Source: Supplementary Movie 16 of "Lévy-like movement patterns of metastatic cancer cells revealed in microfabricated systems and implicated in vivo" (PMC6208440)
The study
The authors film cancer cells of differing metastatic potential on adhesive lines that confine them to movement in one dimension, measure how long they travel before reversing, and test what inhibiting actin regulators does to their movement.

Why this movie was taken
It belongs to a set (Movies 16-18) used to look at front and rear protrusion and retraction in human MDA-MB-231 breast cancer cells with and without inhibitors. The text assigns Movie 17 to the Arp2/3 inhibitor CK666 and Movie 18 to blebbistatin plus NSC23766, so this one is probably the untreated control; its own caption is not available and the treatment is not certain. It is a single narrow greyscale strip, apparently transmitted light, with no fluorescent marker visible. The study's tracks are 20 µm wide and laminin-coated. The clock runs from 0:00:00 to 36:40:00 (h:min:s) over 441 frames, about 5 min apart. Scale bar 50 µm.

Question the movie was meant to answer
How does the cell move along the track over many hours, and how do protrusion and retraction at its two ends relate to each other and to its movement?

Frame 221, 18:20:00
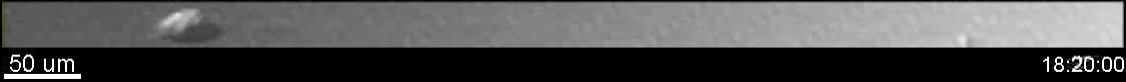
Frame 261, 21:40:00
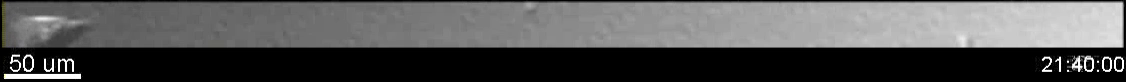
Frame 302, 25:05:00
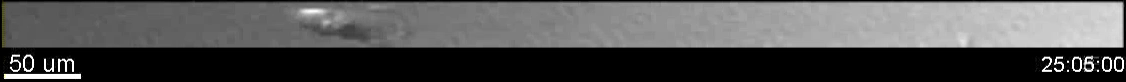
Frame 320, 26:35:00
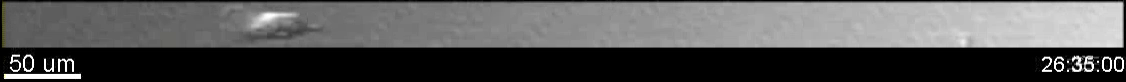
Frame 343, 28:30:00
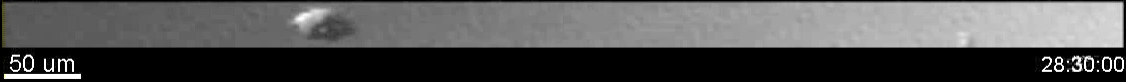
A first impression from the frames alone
Lasting change of migration mode around the first reversal: from a compact crawler to a fast stretch-and-snap cell with a large lamella. Seen: before about 20:00 the cell is mostly 36-60 µm long, thick and blunt, with only faint hints of a thin margin, and moves at 0.5-0.9 µm/min. After 22:05 it repeatedly shows a clear curved thin margin 20-25 µm ahead of the body, stretches to 70-90 µm, snaps in 25-40 µm at the rear and averages 0.85-1.3 µm/min on its long runs. The margin is visible in both travel directions (25:05 and 26:10), so a directional shading effect is unlikely to explain it. Large stretch and release also continue past the starting site at 36:05-36:40, on track this cell had not visibly crossed, which weakens the footprint-conditioning explanation. Inference: the cell changed state (adhesion, Rac activity, cell-cycle stage or time in culture). Speed had already risen gradually, so the change may not be a sharp switch.

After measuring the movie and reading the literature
A crawling cancer cell turns faster and springier
In one untreated breast cancer cell, crawling changed over many hours from compact and smooth to longer, faster and stretch-and-snap behind a visible thin front, but the change began before the cell first turned around, only one of two other cells drifted the same way, and such states are already described.

Movie 16 follows one untreated control cell. After seven nearly still hours it crawls left over fresh track, is partly cut off by the frame edge at about 20-22.7 h, turns, reverses twice more and runs right past its starting place.

Two limits come first. Nothing in the movie reports adhesion, Rac or cell-cycle stage, so cause is untested. And the one test that could separate a change in the cell from a change in the track, movement beyond the starting site, is indecisive: Movie 13, the same cell in fluorescence, keeps a high path speed there (1.17 µm/min), but shows only 3 of 39 large rear jumps, close to 3 of 53 before reversal. Dimming makes its outline less reliable.

Within view the change is real. Length goes from about 50 to 70 µm, length changes per five minutes from 3 to 7-10 µm, and rear jumps over 15 µm from 0 of 101 and 4 of 53 intervals to 34 of 157. Most long runs speed up, also at matched positions, though 27-30 h is slow. The thin front is at chance before 20 h and still at chance at 22.7-25.3 h (9% vs 8%), apart from frames seen by eye; later it is found in 19-50% of frames against 1-6% on empty track, in both directions. Debris sharpness gives no sign of a focus step.

The first reversal is not its start. Length and speed rise beforehand, and 70-µm stretches appear from 15.5 h. With free break points, length and its variation fit a ramp better than a step; speed cannot tell them apart, and in Movie 13 step and ramp are close. The frame edge hides the critical hours.

Of two other control cells, one drifts the same way with steps at 11.6-15.5 h and one alternates. Neither ties mode to its first reversal.

The best reading, an inference at about 0.55, is a slow passage from a steady-length moving state to one with an oscillating rear. Both states and spontaneous transitions between them are described for this cell line on lanes, and a similar pair in lung cancer cells. Footprint conditioning stays the main rival at 0.18. The source paper shows stretched and compact control cells and notes that elongation need not mark turns, but in the figures opened (1, 5, S2, S14) I found no shape against time. What is left as new is one slow, well-followed example.

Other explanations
1) First reversal triggers the change (0.07). For: single-step optimum 22.7 h; in Movie 13 step and ramp are close (length variation 56.8 vs 54.9; speed -63.3 vs -65.0), and frame-level fits favour a step for variation (9345 vs line 10170). Against: rise begins near 15.5 h; 0 of 2 other cells tie mode to first reversal.
2) Return on track conditioned by its own footprint (0.18). For: PMC8257581 reports more speed and spreading on conditioned track; return is faster at matched positions; beyond the starting site rear jumps fall to 3/39. Against: change starts outward on track it had not crossed in view; path speed stays 1.17 µm/min beyond the start. Earlier cells or unseen visits cannot be excluded.
3) Focus or display (0.05 for the whole; perhaps 0.2 for margin visibility). For: fluorescence is less saturated after about 22 h. Against: debris sharpness 16.9-20.7 and background noise 0.016-0.019 with no step at reversal; rear jumps repeat in fluorescence.
4) Cell cycle, growth, or light exposure every 5 min, or other (0.15): not testable; no division seen.

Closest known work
Nearest: PMC11062138 (opened, passages), review of 1D migration. MDA-MB-231 on fibronectin lanes show a moving state with steady length, one with oscillating rear and two spread states, with spontaneous transitions between all (citing Amiri et al. 2023, not found by search). Same: cell line, geometry, states, transitions. Left as new: one cell on laminin taking many hours over the transition, with margin visibility and length followed together.
PMC4749554 (opened, passages): H1299 cells in 2D show smooth Continuous and stepwise Discontinuous modes that inter-convert spontaneously. Differs: there the smooth mode is the directional one.
PMC8257581 (opened, passages): footprints on 1D lines raise speed and spreading and govern reversals. Differs: here the change starts on fresh track; its continuation past the start is only partly shown.
PMC10449835 (abstract only): keratocyte slow/fast switching with lamellipodium change.

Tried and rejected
Two earlier margin detectors failed. The fixed-threshold one was confounded by compression noise at the dark left side; furthest textured column gave 38% vs 34% null at 22.7-25.3 h and 31% vs 42% null on the matched return. They were replaced by column energy with an empty-track null.
A ramp with its knee fixed at 22.7 h was chosen after seeing the data; it was replaced by free knees. The edge over line+step there was small for variation (16.6 vs 18.7), and for speed a line was nearly as good (-60.3 vs -61.3).
Fluorescence length: with fixed and adaptive masks it falls after about 30 h while DIC length does not, so I do not use it alone; this may be dye dimming or focus. In Movie 15 a step is as good as or better than a ramp for speed, and a line is best for variation; its mask may touch overlaid track lines. Edge-cut frames excluded. First block test crashed, rerun in a check.

